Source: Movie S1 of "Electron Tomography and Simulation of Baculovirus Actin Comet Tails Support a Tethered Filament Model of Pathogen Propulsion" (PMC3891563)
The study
The authors infect cultured vertebrate cells with baculovirus, a small virus known to use host actin to move in insect cells, and study the actin "comet tails" by live imaging, electron tomography and simulation.

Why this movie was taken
It is the live-imaging description of the tails in B16 mouse melanoma cells (spinning disc microscope). Title cards separate two parts. Part 1: GFP-actin (green) and mCherry-tagged baculovirus (red). Part 2: five rows, each with two single channels in grey and a merge at right. Rows: mCh-Baculovirus/GFP-Actin; GFP-VASP/mCh-Actin; mCh-ArpC5 (Arp2/3 complex subunit)/GFP-Actin; GFP-CPbeta (capping protein)/mCh-Actin; GFP-Cofilin/mCh-Actin. In merges GFP is presumably green and mCherry red. A stray "mCh-ArpC5" label also appears in the VASP row. Red arrowheads mark comet tail heads. Part 2 scale bars 1 µm; its clock, apparently min:s, reaches 01:33. The frame interval is not stated for this movie.

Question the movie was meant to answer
How do virus and actin behave in these cells, and where is each labelled protein relative to actin?

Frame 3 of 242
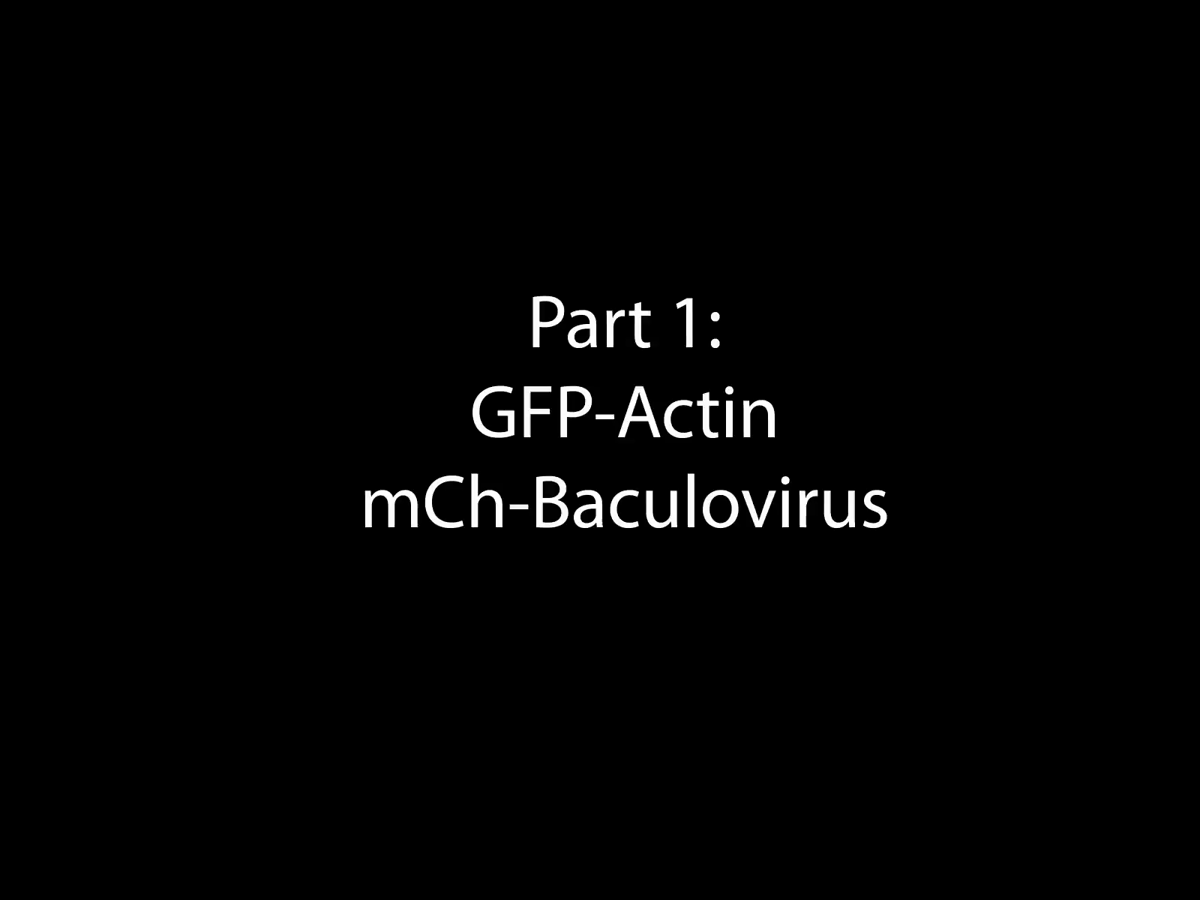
The system is a B16 mouse melanoma cell whose actin machinery is put to work by an invading baculovirus. From work in insect cells, the rod-shaped nucleocapsid, a few hundred nanometres long, is known to carry a WASP-like protein, p78/83, that activates the host Arp2/3 complex. Arp2/3 nucleates new filaments as branches on existing ones, their barbed ends elongate against the capsid, and this growth pushes the virus forward while the older network is left behind as a comet tail. In other actin-based systems, capping protein keeps filaments short and growth focused near the load, cofilin helps take apart older filaments, and VASP promotes elongation, though not every pathogen needs it.

Part 1 pairs GFP-actin, which reports monomers as well as filaments but stands out where filaments are dense, with mCherry-baculovirus, so it can test whether virus particles ride at the tips of actin tails and how they move through a vertebrate cytoplasm. Part 2 will then ask where along the tail each regulator sits.

This frame is only the title card naming the two labels. No cell is visible, so it shows nothing yet about infection, tail formation or movement.

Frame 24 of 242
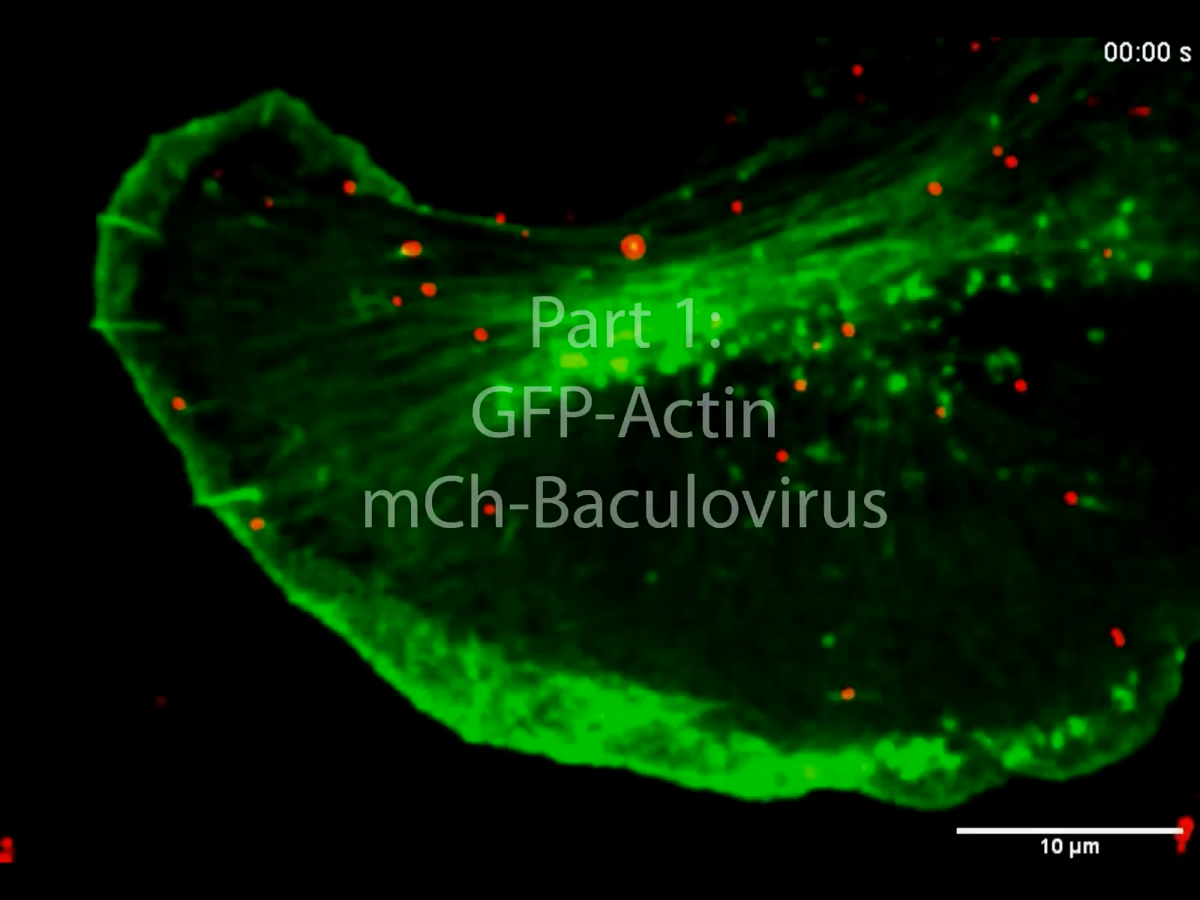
The B16 cell is running its own actin programme while carrying many baculoviruses, and only a few of these seem to have recruited actin at the clock's zero. GFP-actin is concentrated in a broad lamellipodium along the convex edge. Short spikes cross the thinner rim, probably microspikes of bundled filaments, and long bundles follow the concave side, probably contractile. Branched Arp2/3 networks are known to build lamellipodia, so the virus would be drawing on the same nucleation machinery and monomer pool.

mCherry-virus spots are scattered through the cell's area, and one or two in the actin-poor interior have a faint actin streak beside them, consistent with short comet tails. Most have no obvious tail; they could be still enclosed in endosomes, stuck on the cell surface, or not yet active. A few spots lie outside the cell, presumably on the glass. Actin puncta without virus are probably the cell's own, perhaps endocytic or vesicle-associated. This first image cannot show whether any virus is moving.

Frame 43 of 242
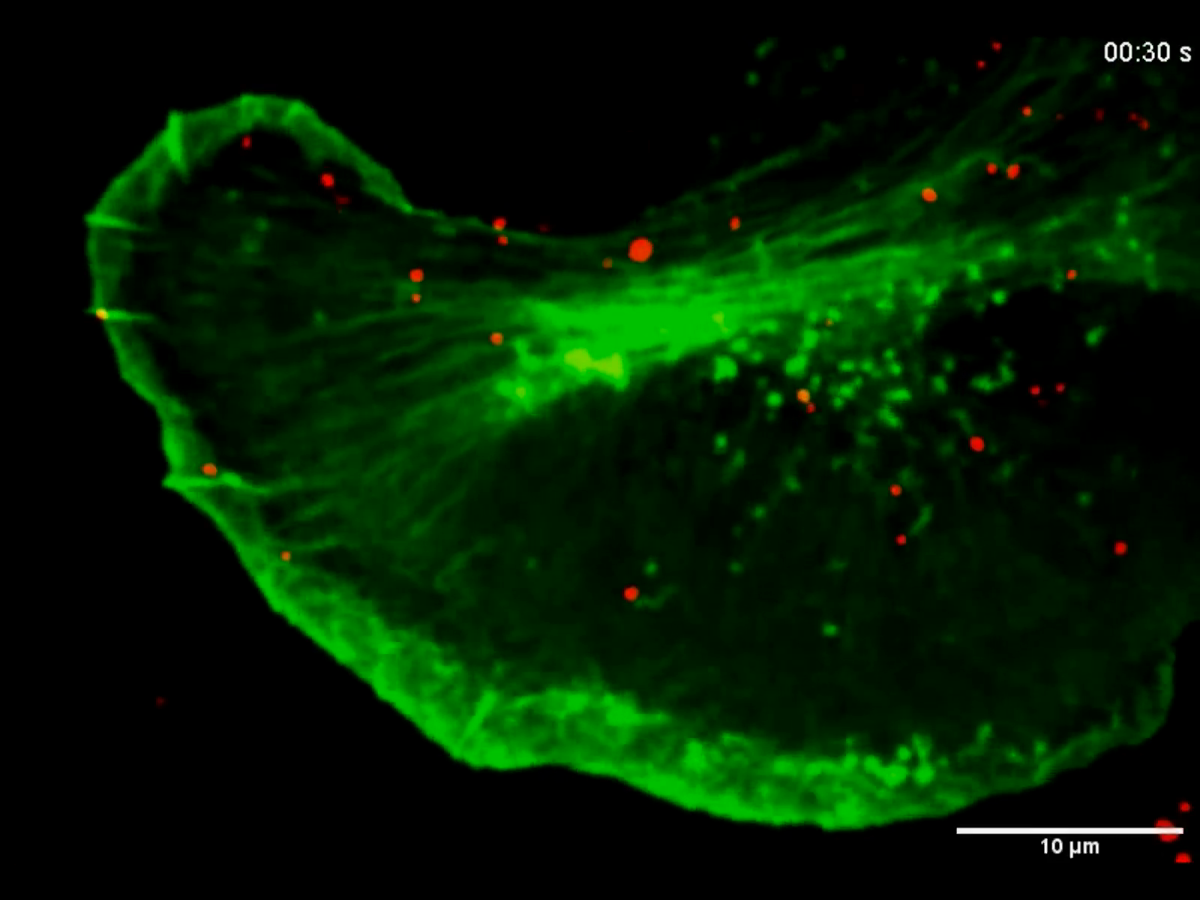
At least one baculovirus is now riding on actin assembly, and its tail is turning over almost as fast as it is built. In the actin-poor interior, a virus that was faint and tail-less around 18 s brightens, probably by rising into the focal plane. By 24 s it has a tail trailing behind it, and by 30 s it has veered sideways with the tail curving along its path. If this is one particle, it covers about 4 µm in 12 s, roughly 0.35 µm/s. The tail stays only about 2 µm long, so older filaments must vanish within several seconds, presumably by severing and depolymerization that return monomers to the pool.

At the front, another virus runs along the lamellipodium at a similar speed between 12 and 24 s, enters an edge spike and is at its tip by 30 s. It shows no resolvable tail against the dense actin there. Other spots shift or disappear, so actin may not drive them all. The large spot by the concave edge barely moves, which argues against whole-cell drift. Meanwhile the lamellipodium reshapes and gains spikes, so the cell's own assembly continues alongside.

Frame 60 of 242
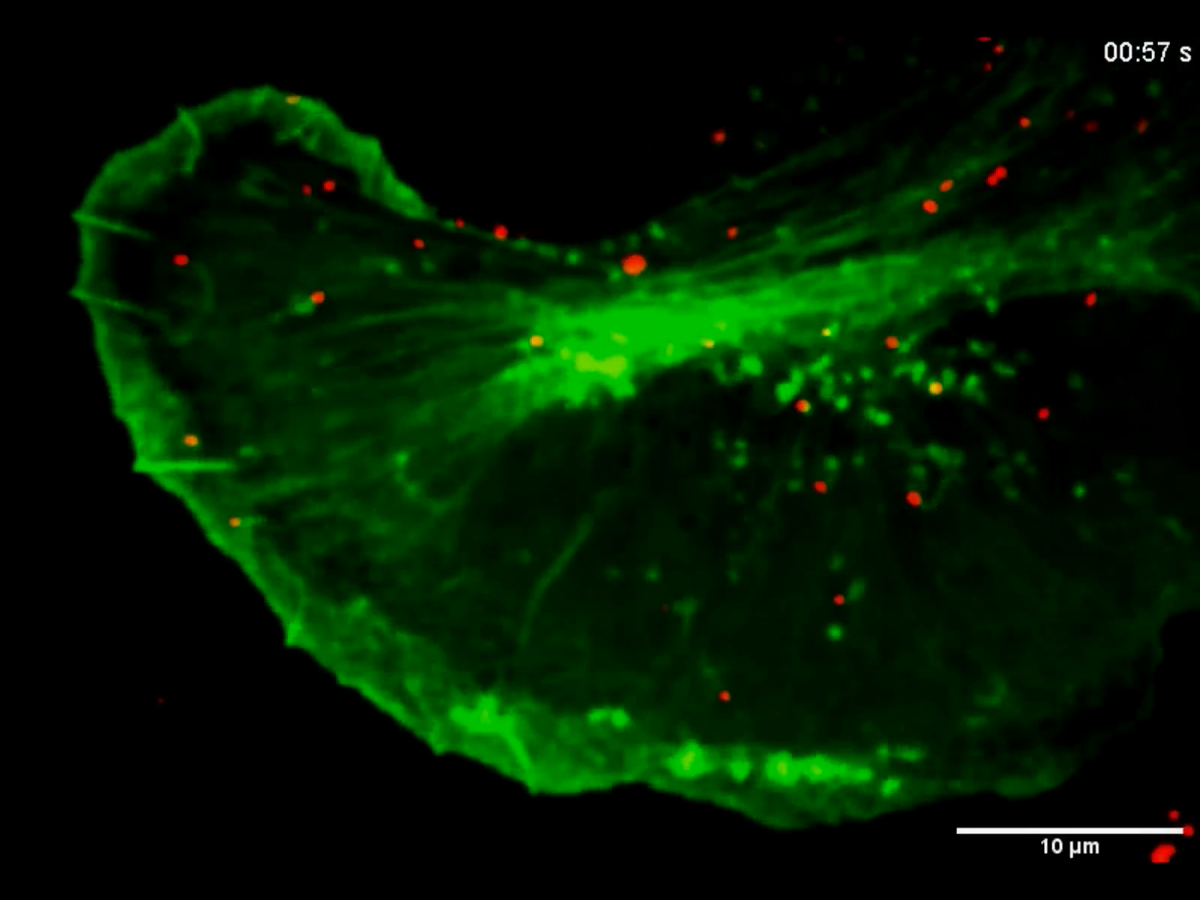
Actin-based motility now looks like an activity of several viruses, at similar speeds and often broken by turns and stops. At the front, the virus parked at a spike tip leaves it after 42 s, runs about 4 µm back into the cell by 51 s, then curves round at 0.4–0.5 µm/s with a bent actin tail behind it. Nearer the interior, two viruses lying close together advance at about 0.5–0.6 µm/s between 36 and 42 s, then slow; by 57 s one still has an actin patch against it. Another, heading toward the lower rim, covers about 2 µm in the last 6 s but shows no clear tail, so its drive is unproven.

The virus I followed earlier is about 1 µm back along its track at 33 s, its tail no longer visible, and is gone by 36 s. It probably turned, then left the focal plane.

Meanwhile a thin actin bundle in the interior lengthens to about 6 µm with no virus at either end, so it is probably a cellular bundle forming or entering focus, not a comet tail. The front edge advances about 1 µm, while the opposite end of the rim dims and pulls in.

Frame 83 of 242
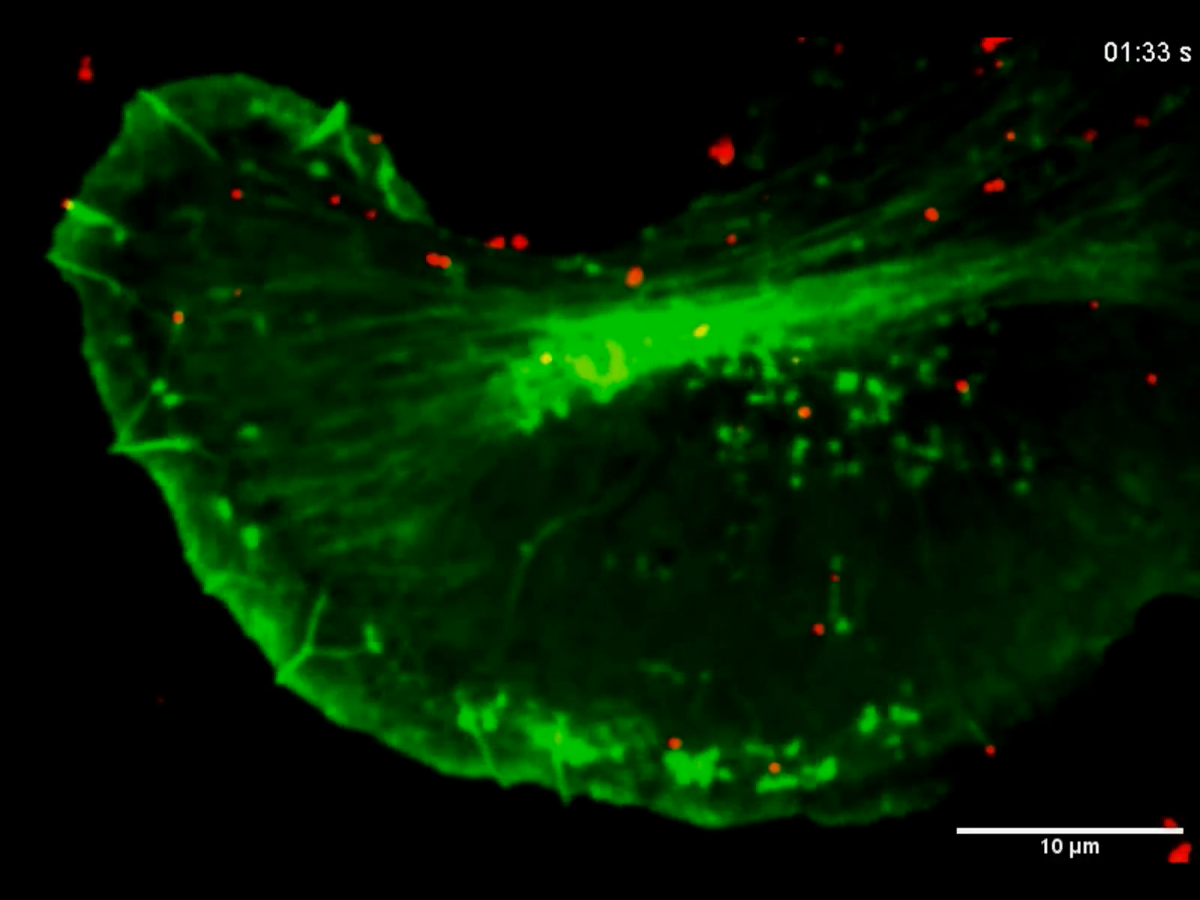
At the front, a baculovirus probably reverses course: it turns back from the lamellipodium and runs inward, so its direction is not dictated by the cell's own protrusion. At 57 s its actin patch lies on the interior side. From 63 s the virus moves inward, reaching about 0.3–0.5 µm/s between 69 and 87 s, and by 87 s a thin tail trails toward the rim. That tail is nearly 3 µm long, about the distance covered in the last 6 s, as expected if filaments stay behind as the virus advances. By 93 s both are gone, through disassembly or loss of focus.

The virus that had left one spike goes the opposite way: it completes its curve, travels out along a neighbouring spike from about 60 s, and stops at the tip at 72 s. Another runs toward the rim from 75 to 90 s with a tail trailing inward. Viruses in the interior also run toward the lower rim with tails, while others creep along slowly.

The virus-free bundle in the interior persists throughout, so it is probably more stable cellular actin. Meanwhile the front advances about another micrometre, the opposite rim retracts, and spikes converge into a V at the edge, probably as bundles sweep sideways and join.

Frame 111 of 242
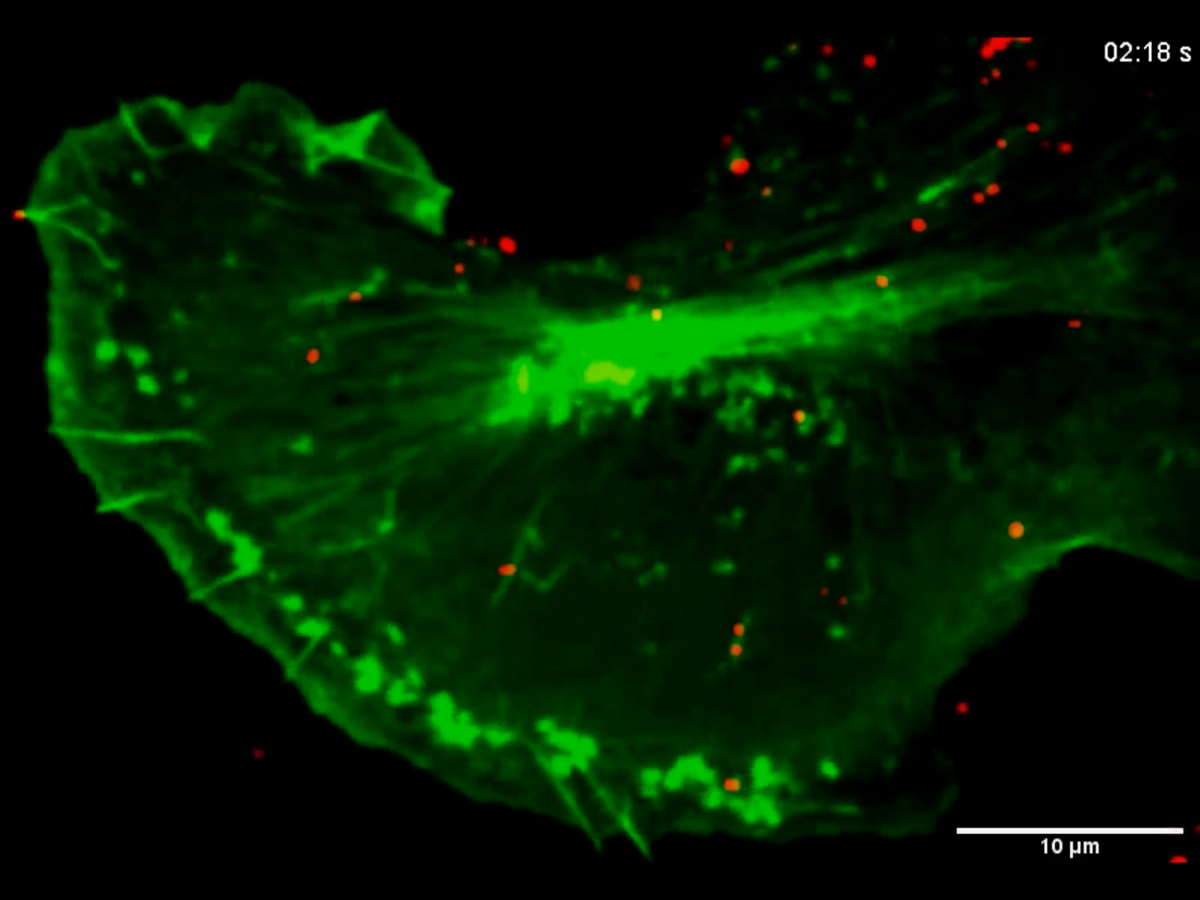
At the front, the same comet cycle repeats: probably two baculoviruses run inward one after the other along nearly the same path. The first covers over 2 µm between 102 and 108 s, then slows to about 0.2 µm/s, with a thin actin tail behind it. The second seems to approach the lamellipodium, turn at its base by about 114 s and follow at roughly 0.4 µm/s. Dense actin or bundles there may steer them, but this is a guess.

The virus that ran up the edge spike stays at its tip, moving outward only about 0.05 µm/s, close to the advance of the edge itself. Because it came from the cytoplasm, it is probably inside the spike, pressed against the membrane and carried forward with it, its own propulsion stalled.

The cell meanwhile assembles more virus-free actin patches behind the lamellipodium and folds its upper margin into ruffles. Its rear margin draws in several micrometres, with actin lining the deepening notch, consistent with contraction.

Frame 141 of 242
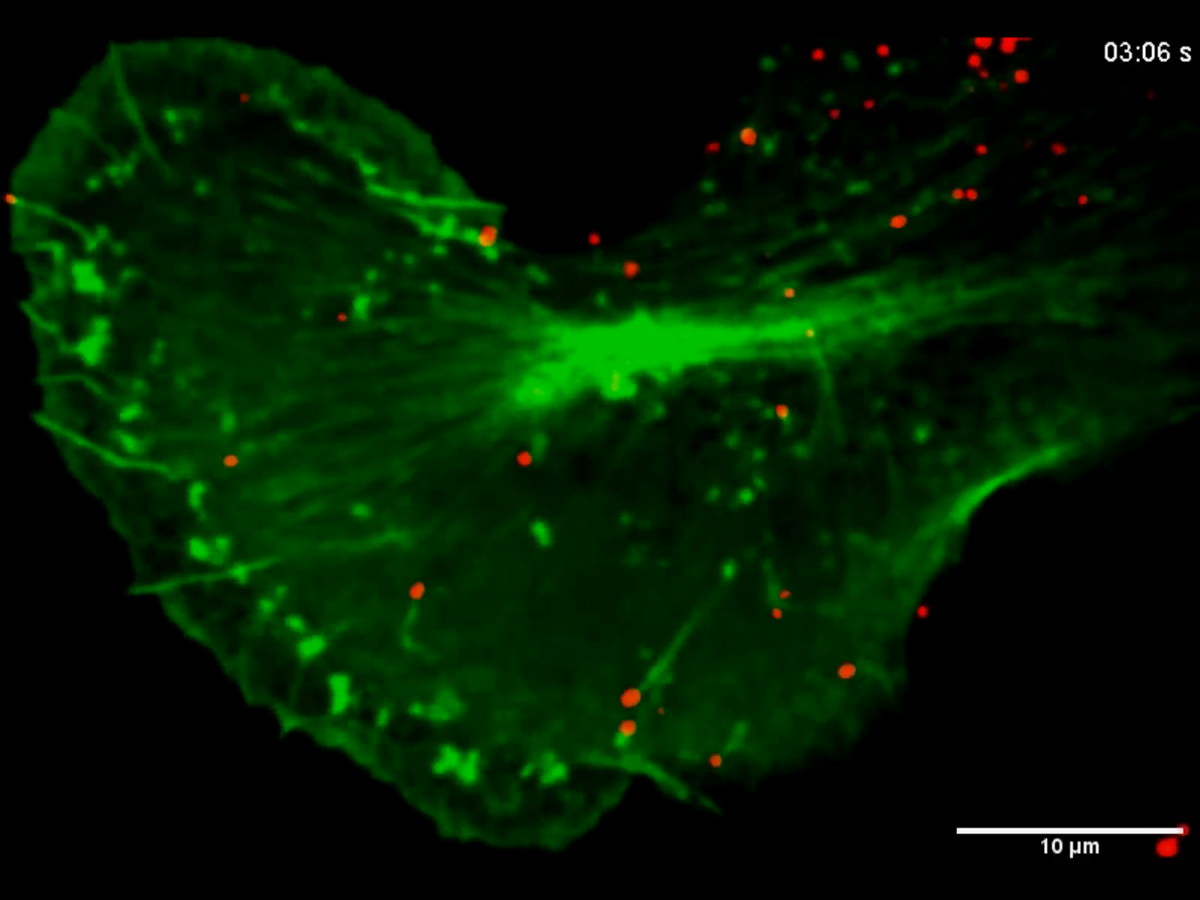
Baculovirus motility can be sustained: two likely tracks each cover about 20 µm in 48 s at a nearly constant 0.4 µm/s. An unusually large spot crosses the cell from near the retracting rear margin. The other virus passes among the actin patches behind the lamellipodium, then turns inward around 171 s with a short curved tail behind it. At roughly 2.7 nm per subunit, this speed needs about 150 subunits/s per pushing filament, near rates expected from cytoplasmic actin, so assembly probably sets the pace.

The large spot trails a streak that reaches about 7 µm by 186 s, and its far end stays put while the virus advances. Only the nearer 5 µm lies along the path this virus took. The outer 2 µm probably belongs to a smaller virus that crosses its track at 168 s, or to a cellular bundle. Filaments on the path last perhaps 15 s, longer than in the short tail seen earlier. Disassembly, rather than speed, probably explains the variation in length.

The cell meanwhile smooths its ruffled upper margin into a broad lamellipodium, pushes out a lower lobe and keeps retracting its rear.

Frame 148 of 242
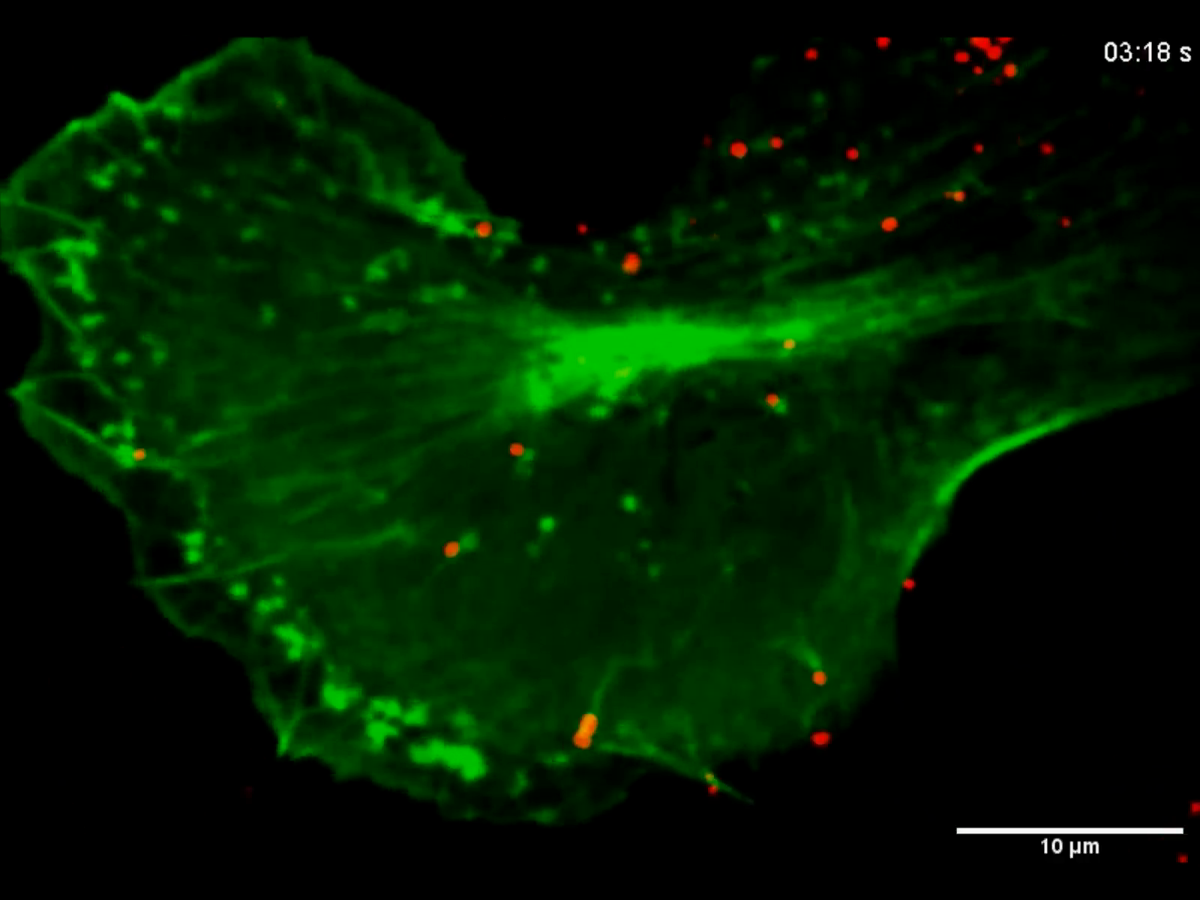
Tail assembly keeps moving the baculoviruses, but several slow or stop on reaching the cell's margins. The large particle runs at about 0.4 µm/s for 6 s, then halts near the lower rim beside a second virus. Its 7 µm tail loses its older part and is down to roughly 3–4 µm by 198 s, so disassembly does not depend on the virus moving. Another virus reaches a lower-edge spike by 189 s and stays there; one heading for the front slows at the base of the lamellipodium. Membrane tension and dense cortical actin probably resist them.

Deep in the cytoplasm, a virus apparently turns back after 195 s, its actin patch now on the opposite side. Two more travel nearly the same path until they can no longer be separated, perhaps because one follows the other's tail.

The lamellipodium meanwhile thins and becomes scalloped between its spikes, suggesting weaker or less stable branched-actin assembly, while the lower lobe retracts.

